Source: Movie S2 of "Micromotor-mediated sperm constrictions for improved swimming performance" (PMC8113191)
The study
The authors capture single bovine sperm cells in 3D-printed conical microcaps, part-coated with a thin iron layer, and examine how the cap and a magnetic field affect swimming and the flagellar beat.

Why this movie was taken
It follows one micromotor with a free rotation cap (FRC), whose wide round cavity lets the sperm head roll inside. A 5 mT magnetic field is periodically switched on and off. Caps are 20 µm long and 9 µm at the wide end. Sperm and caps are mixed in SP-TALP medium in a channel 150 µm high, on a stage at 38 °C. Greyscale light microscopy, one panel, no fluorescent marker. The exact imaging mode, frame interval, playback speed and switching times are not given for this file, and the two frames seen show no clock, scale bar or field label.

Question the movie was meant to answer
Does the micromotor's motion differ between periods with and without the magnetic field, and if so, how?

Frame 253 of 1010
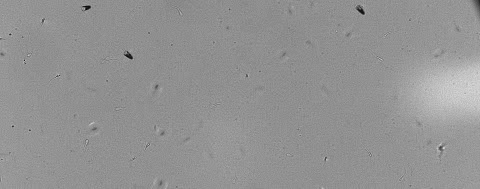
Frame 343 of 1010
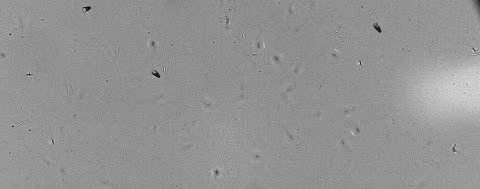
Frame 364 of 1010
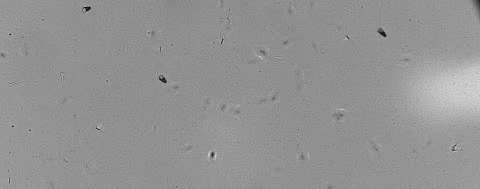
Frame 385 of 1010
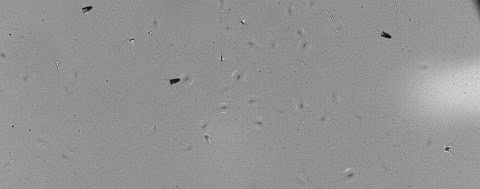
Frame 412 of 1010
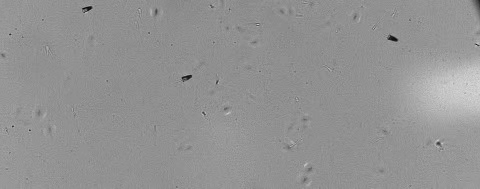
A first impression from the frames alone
The two swimming caps are more nearly parallel without the field than with it. In the probable off stretches (about 231-364 and 605-663) both swimmers settle on nearly the same oblique heading, closed tip first with the rim showing. In the on stretch (about 385-548) they diverge by up to about 45 degrees. This strains the notes' paired explanations. If each cap has its own off-axis magnetisation and cones around the strong field, a weak ambient field should leave the caps at different headings too, unless both stop at a matching roll phase. A common non-magnetic cue is an alternative. Rheotaxis is known in bovine sperm: near a wall the tip points toward the wall and slow flow sweeps the rear round like a weathervane. That would explain tilt, slow monotonic turning and a shared heading together. Flow here is a guess; stuck debris does not exclude it, and uncapped sperm do not obviously share the heading. Only two swimmers are seen, so chance or gravity plus wall contact remains possible.

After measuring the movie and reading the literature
Swinging caps look less parallel with field on
In one movie, two iron-coated caps driven by sperm pointed in more nearly the same slanted direction while the magnet was off; with it on, both swung about a similar average direction but out of step, so at most moments they looked less parallel.

What sets the heading without the magnet cannot be decided from this movie: the needed tests (rotated stage, cancelled ambient field, imposed flow, more caps) cannot be run here, and the nearest no-field comparison, two motors in S1, heads elsewhere.

The observation itself holds for the two swimming caps. A third cap that does not swim lies flat with the field on and tilts with it off, which dates the switches. In the first off stretch with both swimmers the motor holds 38 degrees and the other 51, a difference of 13. In the second they differ by 6, but are still turning, so a joint plateau is seen in one of two stretches. In the on stretch the mean difference is 26 and the maximum 49.

Most of this contrast is ordinary. With the field on, both caps swing about similar average axes, -9 and -10 degrees, and their difference passes from +30 to -26. The motor repeats its swing in three of three on-periods. The other makes only one partial swing, so its 30-degree cone is weakly known. Caps with off-axis magnetisation should do this, and the source paper explains its motors so.

The reader argued that such caps should not agree without the field unless both stop at a matching roll phase. At four of four on-switches the caps start in the upper part of their range, which fits, but the test was chosen late and three of the four are one motor. Motor shading follows its heading when on and is quiet when off. The second cap's does not, and even the stuck cap's shading varies. S5's rolling cap keeps a steady axis, and the paper reports caps rolling without field. So roll arrest is suggestive for one cap and unshown for the other.

The motor reaches 38-40 degrees in two of two full off stretches, approaching exponentially. A weak leftover or Earth field is my leading cause, since a permanent magnet was used, but this is inference. Against it, the stuck cap does not turn to that heading and the motor wavers near frames 810-825. Chance, gravity with wall contact, and flow remain; my drift measures disagree and the sperm-heading test is weak.

Fig 2f already plots the motor's repeated slant without comment. What is left is the second cap and the angle difference: a modest case of known physics.

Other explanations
1. Caps keep rolling with steady axes simply because the torque is gone; no roll lock. For: paper's 0.4 Hz, S5. Against: motor shading is quiet off, but tilt could also hide shading. About 50% as to roll; it leaves the repeated heading unexplained.
For the shared heading:
2. Chance or intrinsic circling (about 27%). For: 2 caps, same turn sense, one joint plateau. Against: motor turn saturates and holds over 100 frames twice.
3. Gravity plus wall, no azimuth cue (about 20%). For: explains tilt, including the stuck cap. Against: motor heading repeats.
4. Rheotaxis (about 8%). For: exponential approach. Against: no significant shared heading of uncapped sperm (R 0.32, p 0.17, n=17, underpowered). Drift tests conflict: tracks give +0.29 +/- 0.15 px per 2 frames in y when off; correlation gives about -0.1 px per frame in y (-0.61 +/- 0.19 over 6 frames) and +x, and about zero y drift when on. So some flow is not excluded.
5. Artefact (about 3%): effect is visible in crops and above the 4 deg noise.

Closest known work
PMC8113191 (source; opened, parts): nearest. Same motor, same coning explanation, repeated slant plotted in Fig 2f. Left as new: the second cap's heading, the on/off angle difference, and tilt of all three caps' views reported here for motor and stuck cap only.
PMC7987682 (opened, passages): simulated magnetotactic bacterium with inclined moment, helical paths; bacteria, no wall or two-swimmer comparison.
PMC4031982 (opened, passages): bull sperm rheotaxis at shear 0.2-9 per s; imposed flow, no caps.
PMC3906569, PMC3861366, PMC10016748: not opened; search summaries only.

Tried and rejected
Uncapped-sperm headings: too few tracks (17 off, 28 on). Bulk drift: two methods disagree, so no limit on flow is claimed. S1 and S5 headings: one against, one for, neither decisive. Third cap's second off fit unconstrained (plateau 86 +/- 24). Roll arrest in both caps, as in my first draft, is withdrawn: the third cap's shading does not support it and the stuck cap shows that the measure is impure.

